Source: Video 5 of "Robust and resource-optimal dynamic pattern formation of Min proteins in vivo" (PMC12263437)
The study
The authors engineer Escherichia coli (MG1655 background) so that the levels of the division-site proteins MinD and MinE can be tuned. They film MinD in live cells at many MinD and MinE levels, in fast and slow growth, and compare its behaviour with reaction–diffusion models.

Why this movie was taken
It is one of a set of example movies, each illustrating one class of MinD behaviour used to sort cells. Green is msfGFP fused to the N-terminus of MinD; brighter means more MinD. The right panel is the time-lapse of one cell, with a clock (00:00 to 02:00, apparently min:s) and a 5 µm scale bar. The left panel is a row of vertical green strips, probably the same cell straightened at successive times, but the paper does not explain it. For MinD dynamics the methods give one image every 2 s, with cells on an agarose pad at 37 °C. The exact strain, inducer levels, growth medium and any cephalexin treatment (used to block division) are not stated for this cell.

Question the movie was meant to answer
How is MinD distributed along this cell, and does that distribution change over time?

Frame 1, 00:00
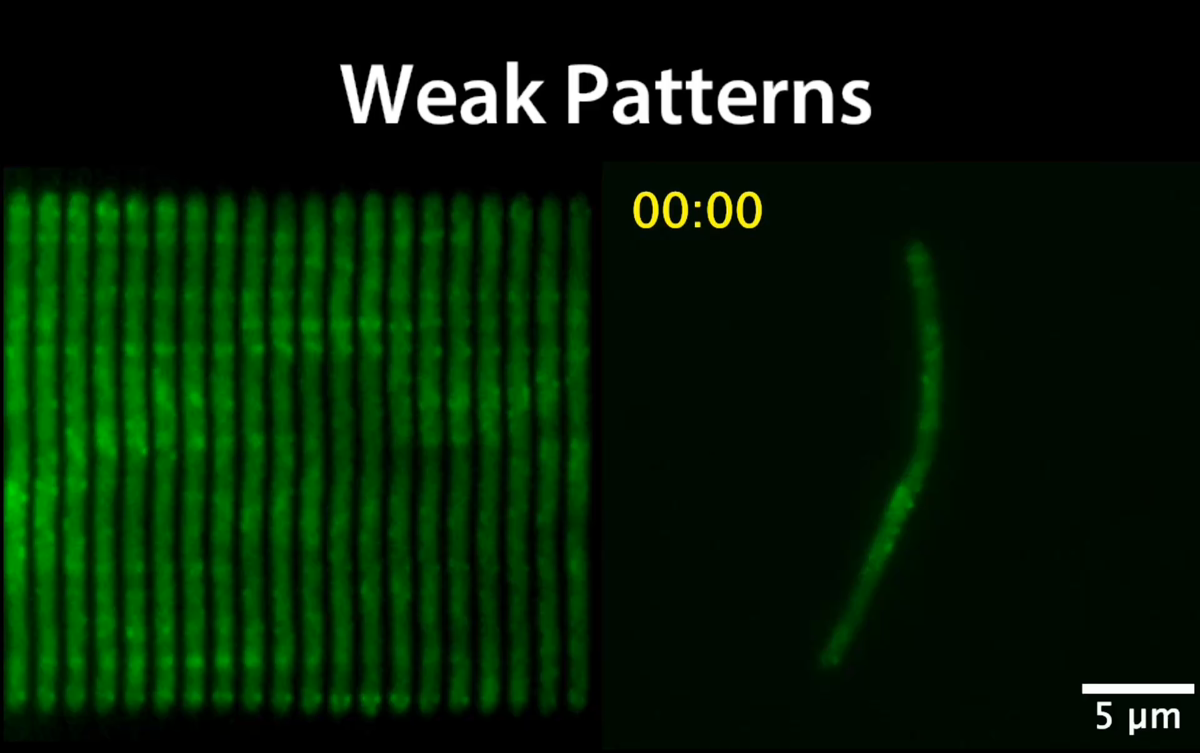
This *E. coli* cell positions its division site with a reaction–diffusion system built from two proteins and the inner membrane. From other work, MinD binds ATP, dimerises and docks on the membrane, recruiting more MinD and MinE. MinE then triggers ATP hydrolysis, and MinD falls off, exchanges its nucleotide in the cytoplasm and rebinds elsewhere. In normal rods this cycle sweeps MinD from pole to pole within about a minute, and MinC, carried by MinD, keeps FtsZ rings away from the poles; long filaments often form several MinD zones. The experiment asks what survives of this pattern when MinD and MinE levels are changed.

The cell is a filament roughly 20 µm long with no visible constriction, so it has grown without dividing, through either Min imbalance or cephalexin. msfGFP–MinD occupies its whole length, with modest enrichment in a broad stretch of the straighter half, beginning just past the bend, and a few small speckles. Neither pole holds a strong cap, and no region is cleared of MinD. Attachment and release are therefore probably only weakly polarised along the cell, though this signal cannot separate membrane-bound from cytoplasmic MinD. One frame cannot show whether the enriched zone moves; the strips, if successive times, suggest faint, shifting bands.

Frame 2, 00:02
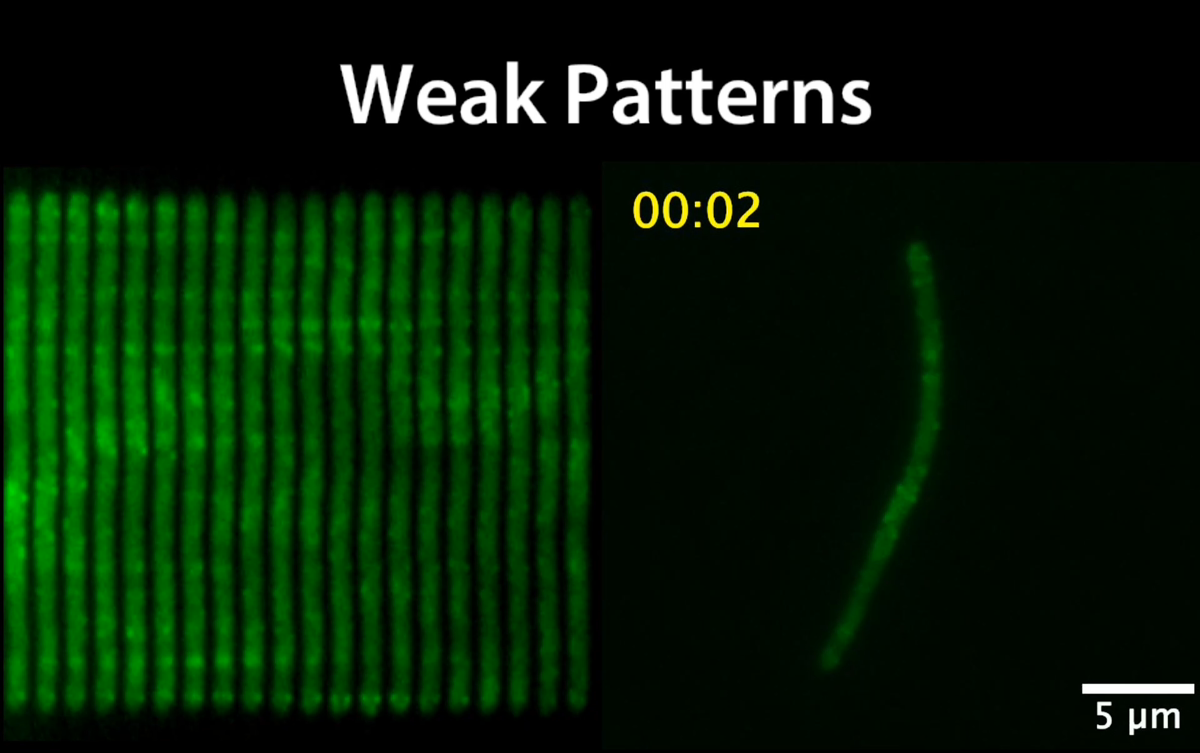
The weak MinD-rich zone survives these 2 s, so some process is holding protein there. From other work, cytoplasmic MinD diffuses at roughly 10 µm²/s and would spread several micrometres in this time, whereas membrane-bound MinD moves only about 1 µm or less. The enrichment is therefore probably membrane-bound MinD, sustained by recruitment and sitting on a large, nearly uniform background.

The zone still lies in the straighter half, but its contrast is lower and its sharp edge beside the bend has softened, with patchy signal now reaching perhaps 1 µm further into the bend. MinD may be attaching ahead of that edge while MinE releases it behind, the start of a slow drift; the lower contrast could also include bleaching or a small focus change. The fine speckles have rearranged, which fits rapid turnover or noise. Both poles remain without a strong cap, so no pole-to-pole sweep is visible yet.

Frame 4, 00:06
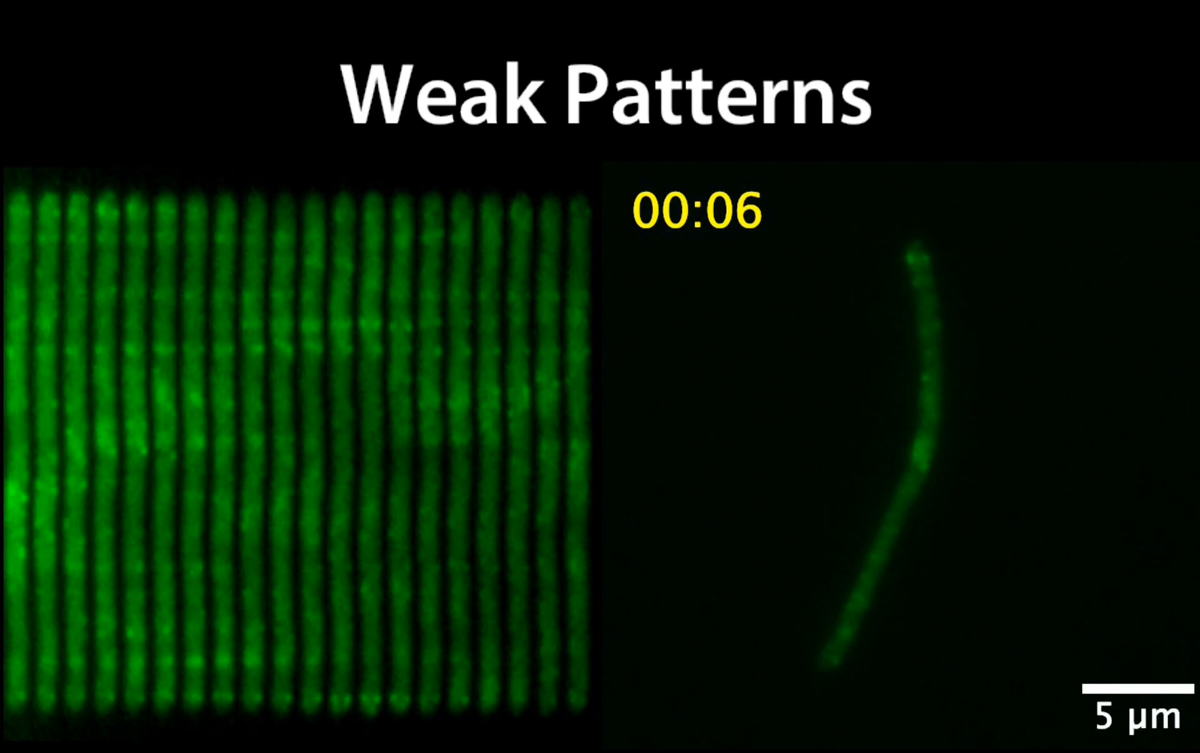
The MinD-rich zone is now travelling along the cell, which supports the earlier guess of a slow drift. Within 4 s the straighter half loses its enrichment while MinD gathers into a compact patch, about 1–2 µm long, at the bend. The centre of the zone has shifted by roughly 2 µm, about 0.5 µm/s, and bleaching or a focus change cannot explain loss on one side with gain on the other.

Membrane-bound MinD probably does not slide this far. More likely, MinE strips it from the rear, and the freed MinD diffuses, recharges with ATP and is recruited at the front. The narrower patch suggests release is outpacing new attachment. In purified systems, Min waves travel at similar speeds.

The background stays high and the far pole gains only a small spot, possibly noise, so most MinD remains unpatterned. The first four strips match this drift and that spot, supporting successive 2 s time points.

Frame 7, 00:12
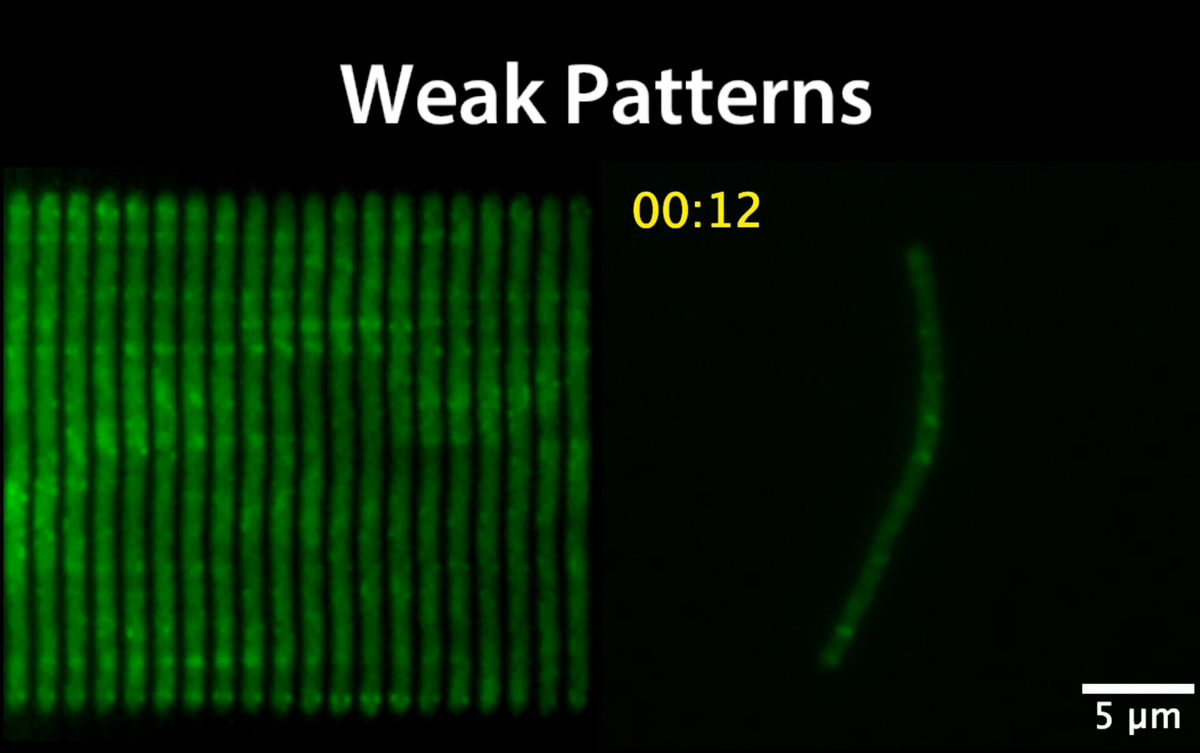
MinD's enriched zone keeps shifting away from the straighter half, but it spreads and breaks up rather than moving as an intact wave. The patch is still at the bend at 00:08; by 00:10 its peak lies about 2 µm beyond it toward the curved half. By 00:12 MinD is left mainly in two small foci, at the bend and about 1.7 µm ahead. Its centre moves more slowly than before, so the earlier 0.5 µm/s is not a steady speed.

The foci brighten and fade near fixed positions, which suggests shifting membrane occupancy rather than sliding clusters. A third, narrow focus, almost 2 µm farther into the curved half, already stands out at 00:08 to 00:10, so MinD gathers ahead of the zone as well as inside it. MinE probably releases MinD at one site while recruitment continues at the next, but too weakly to concentrate the pool. Why these sites recur is unclear; local membrane differences are possible.

The spot at the curved half's pole lasts to 00:10 before fading, so it was probably a brief accumulation rather than noise. A small focus about 2 µm from the opposite pole, faint until now, is brightest at 00:12. Overall dimming probably includes bleaching.

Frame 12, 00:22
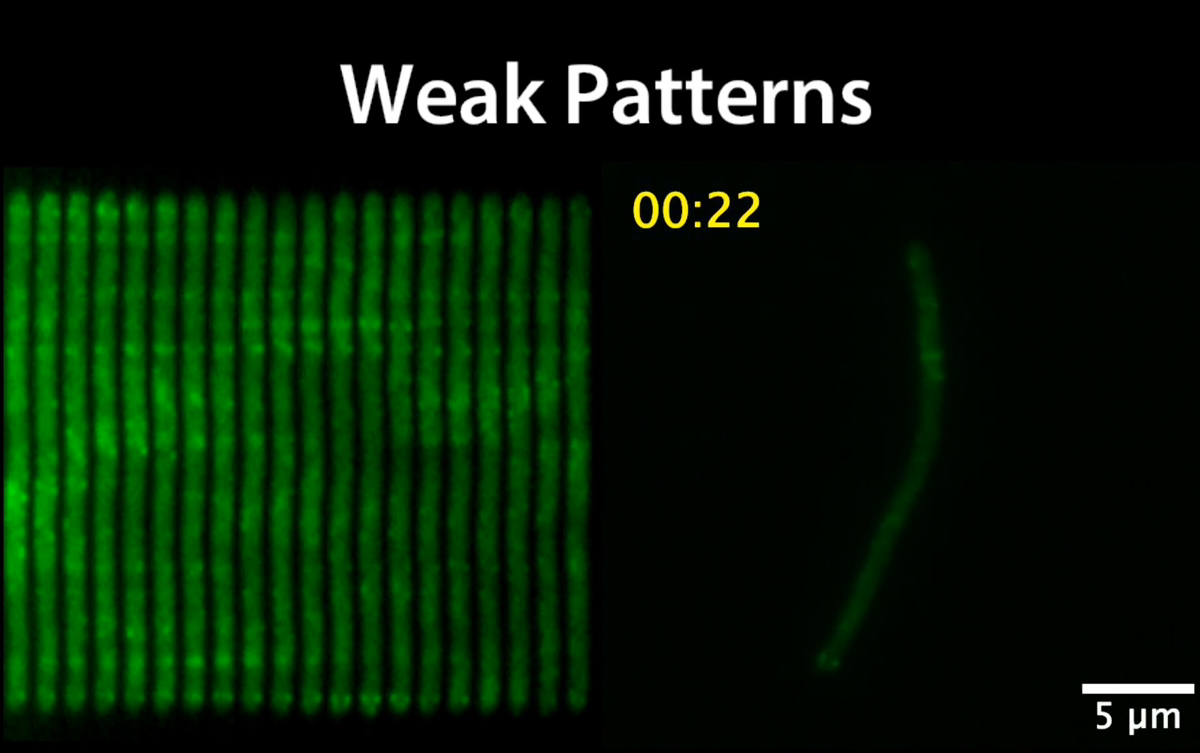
MinD's enriched zone re-forms farther into the curved half, so its break-up at 00:12 was a passing stage rather than the end of the drift. The two foci near the bend weaken from 00:14 and are nearly gone by 00:18. By 00:16 two narrow bands cross the cell about 4 and 5 µm ahead, and the nearer one sits where a focus had shown since 00:08. They stay less than 1 µm apart and stall there to 00:22, when the farther band reaches about 1.8 times the typical signal. The zone therefore advanced by a handover: the new sites filled while the old ones emptied, which fits release and rebinding better than sliding.

The zone's rear edge is now fairly sharp, with dimmer membrane behind it. In normal cells MinE concentrates at such edges and strips MinD; that may happen here, but MinE is not imaged. The bands could be local membrane-bound arcs or rings, though their cause is unclear.

The strong bands stop about 5 µm short of the pole; only weak enrichment continues to within 2-3 µm of it, without a strong cap. A second weak patch lies in the straighter half, about 3 µm past the bend, from 00:16 to 00:20. The background stays high, so recruitment still captures little of the MinD pool.

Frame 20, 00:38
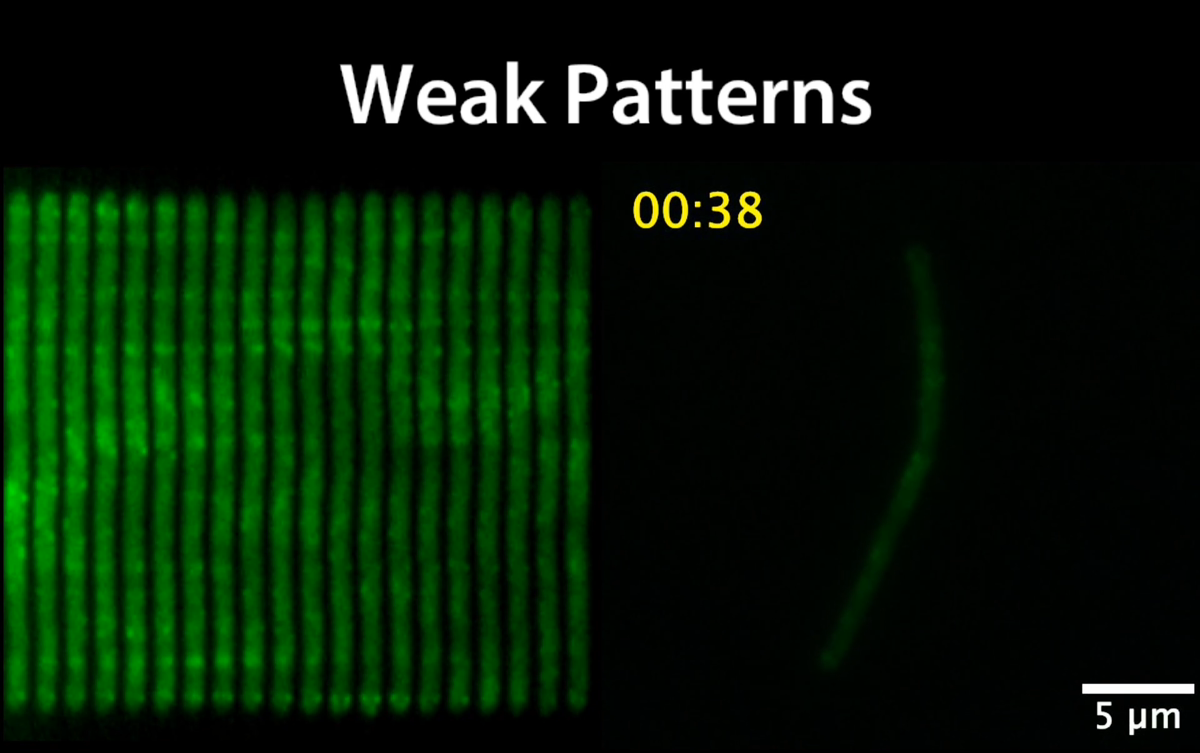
MinD's enriched zone reverses, so the earlier one-way drift now looks like part of an irregular back-and-forth. The two narrow bands persist to 00:24, then fade. By 00:28 MinD gathers in a zone about 2 µm long, 2-3 µm behind the old bands, with a fairly sharp rear edge at the bend. This zone holds to about 00:36 and, at its best, is as enriched relative to the rest of the cell as the zone at 00:00. By 00:38 it has dispersed, and a weaker peak stands at the bend and in the adjoining straighter half, about 2 µm short of the 00:00 peak.

Membrane behind the old zone had been MinD-poor, and MinE there probably declined enough for MinD to rebind. The jump again favours release and recruitment over sliding. The edge also sat near the bend at 00:06, so curvature or another local feature may pin it, though chance is possible.

The straighter half's polar tip brightens weakly at 00:22 to 00:26 and at 00:32, then fades without forming a cap. Overall dimming is probably mostly bleaching, but cannot move the peak. One return does not establish a period.

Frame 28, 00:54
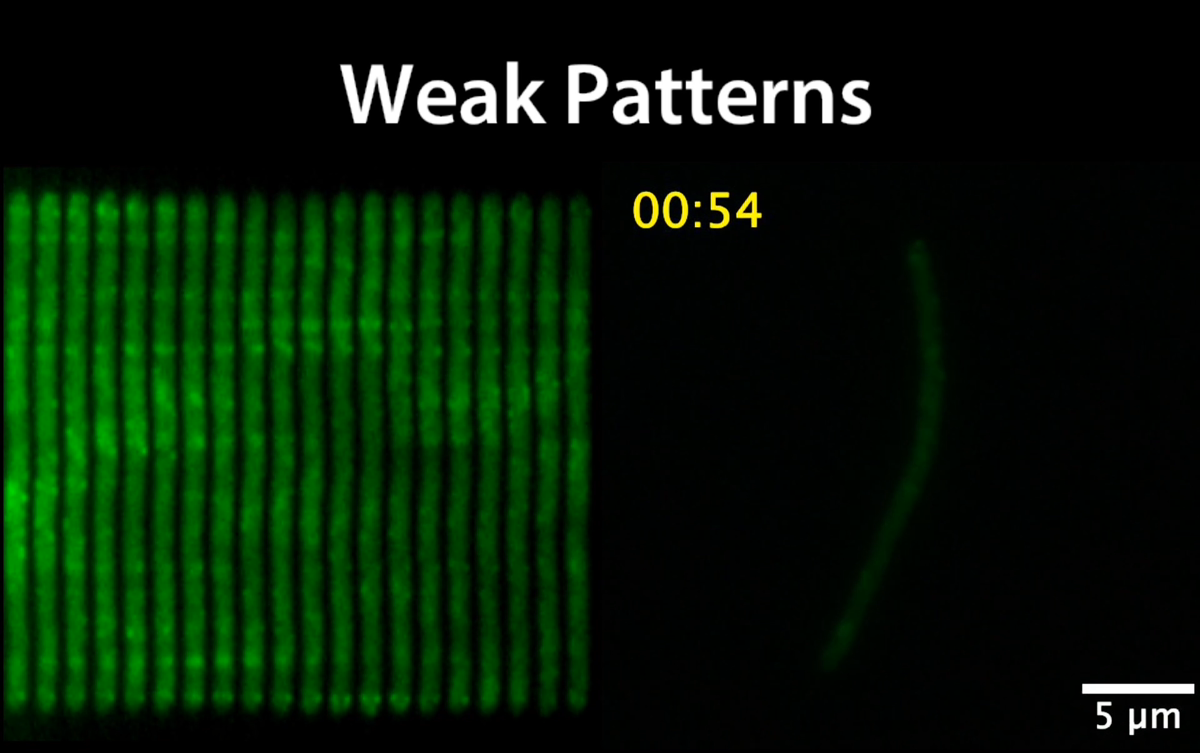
MinD's return to the straighter half does not build a broad zone there, so a regular back-and-forth is still unproven. At 00:40 MinD gathers into a compact focus at the bend, which has nearly gone by 00:42. A smaller focus about 6 µm away, roughly 4 µm from the straighter half's pole, is already faintly visible at 00:40, is brightest at 00:44 and lingers faintly to 00:46. Because the two overlap in time, the second is better read as a separate site of recruitment than as the first focus jumping; it may still have drawn on MinD freed elsewhere.

From 00:46 to 00:52 a weak enrichment returns to the curved half, 2-3 µm from the bend, near where the zone sat at 00:28 to 00:36. At 00:48 it ends near the bend; this third edge there modestly strengthens the idea of a local pinning feature. By 00:54 MinD is almost even, with a weak spot at the curved half's pole. Recruitment probably starts patches that MinE disperses before they capture much of the pool. Bleaching now makes weak contrast harder to detect.

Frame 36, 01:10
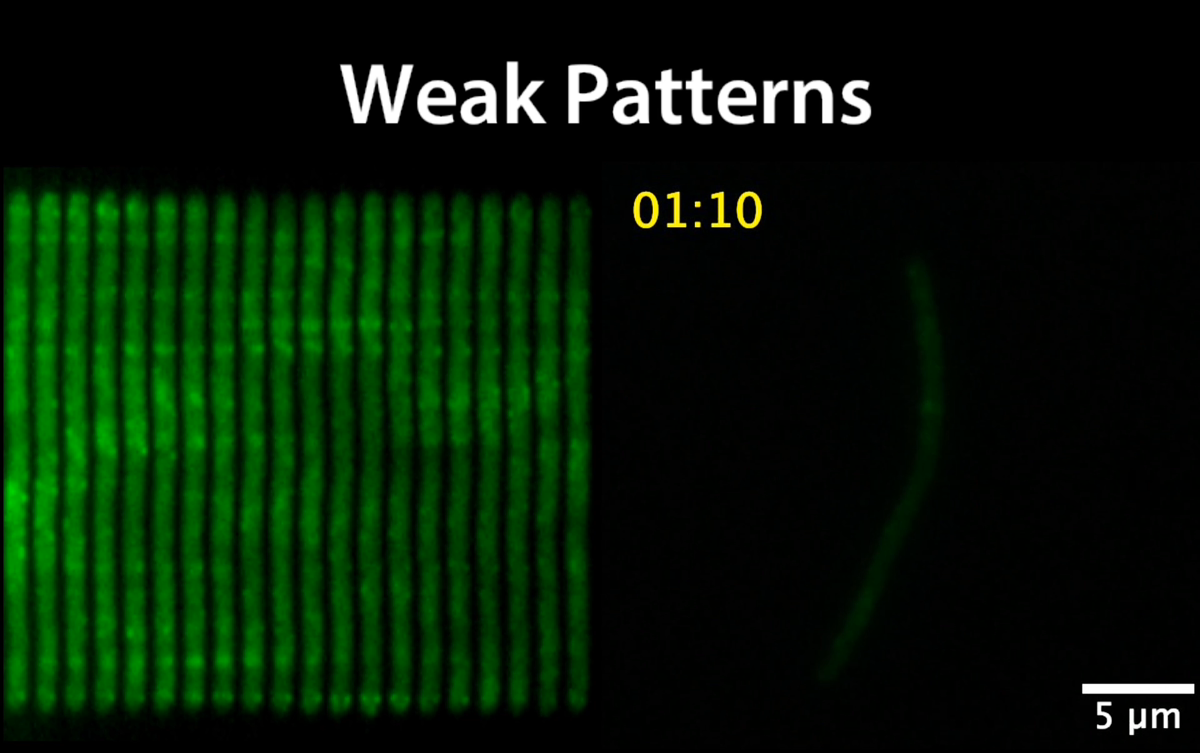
MinD visits the bend again and then leaves it, so weak zones still form and dissolve. A focus at the bend at 00:56 to 00:58 is joined by a patch about 2 µm into the straighter half. Together they make a faint zone roughly 3 µm long, 25-30% above what those positions usually hold, which lasts to about 01:02. A spot about 2 µm from the straighter half's pole brightens and fades with it, at the position that held a focus at 00:12.

As this zone fades, MinD rises in the curved half: a weak patch about 4 µm from that pole from 01:00, then a focus 3 µm from the bend from 01:06, clearest at 01:10. The newest focus lies near where the zone sat at 00:28 to 00:36 and the weak enrichment at 00:50, about 1 µm from the stalled bands. Positions therefore repeat better than timing, which could mean that local membrane or envelope differences favour MinD binding.

The bend has now filled at about 00:06, 00:38 and 00:58, and the unequal gaps do not make a clear period. Recruitment probably still starts patches that MinE disperses within seconds. Dimming to about a third of the starting signal, probably by bleaching, makes single faint foci hard to trust, but the same zones show along both sides of the cell, so they are not only noise.

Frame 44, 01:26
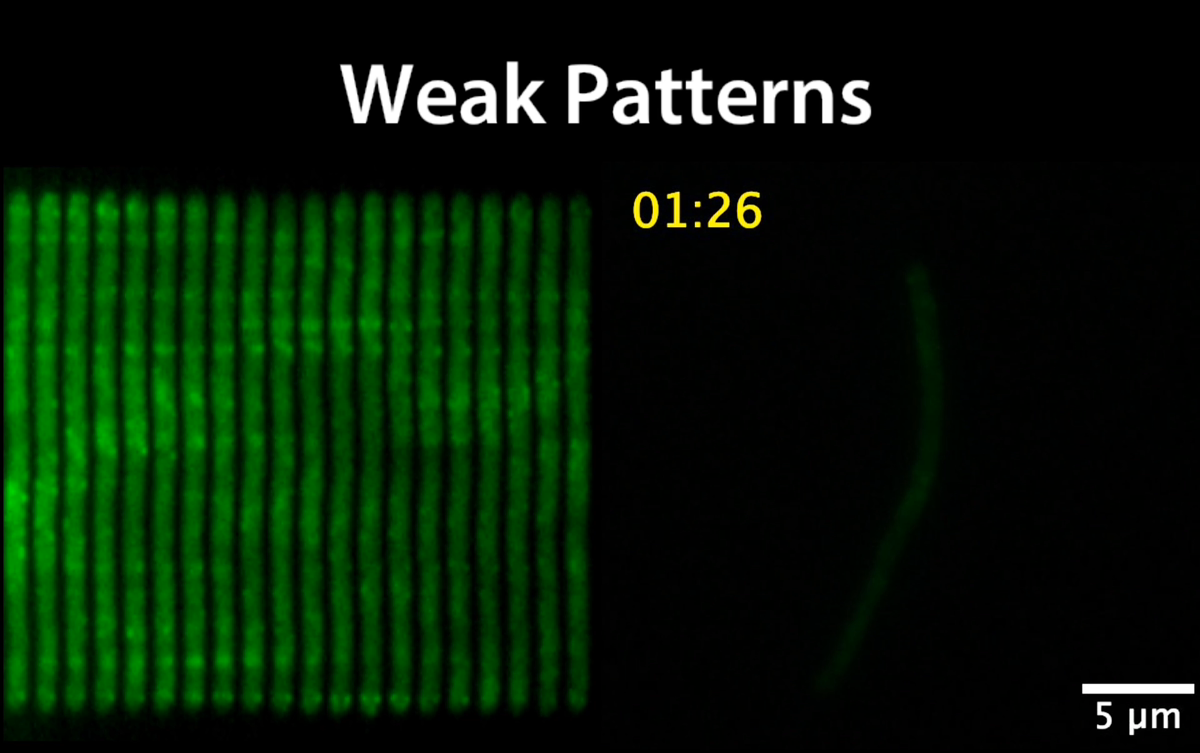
MinD forms another weak zone, and this one moves back toward the bend. The focus seen in the curved half at 01:10 spreads by 01:14 into a patch 3-4 µm from the bend and stays there to 01:18. Enrichment then lies about 1-2 µm from the bend at 01:20 to 01:24, and at or just past it by 01:26. That is roughly 4 µm in 12 s, or about 0.3 µm/s, slower than the first drift but in the opposite direction. It moves in steps, so release at one site and recruitment at the next remains more likely than sliding. A second weak patch lies 2-4 µm from the curved half's pole at 01:22 to 01:26.

The zone is only about 15-30% above what each site usually holds, so MinE-driven release probably still keeps recruitment from building it up. Bleaching lowers the signal, but a strong polar cap or an emptied half would still show, and neither forms.

This shallow profile matters for division: if MinC follows MinD, it would inhibit FtsZ to a similar degree along most of the cell, leaving no clear mid-cell minimum. That could fit the filamentous shape, but FtsZ is not imaged and cephalexin would also explain it.

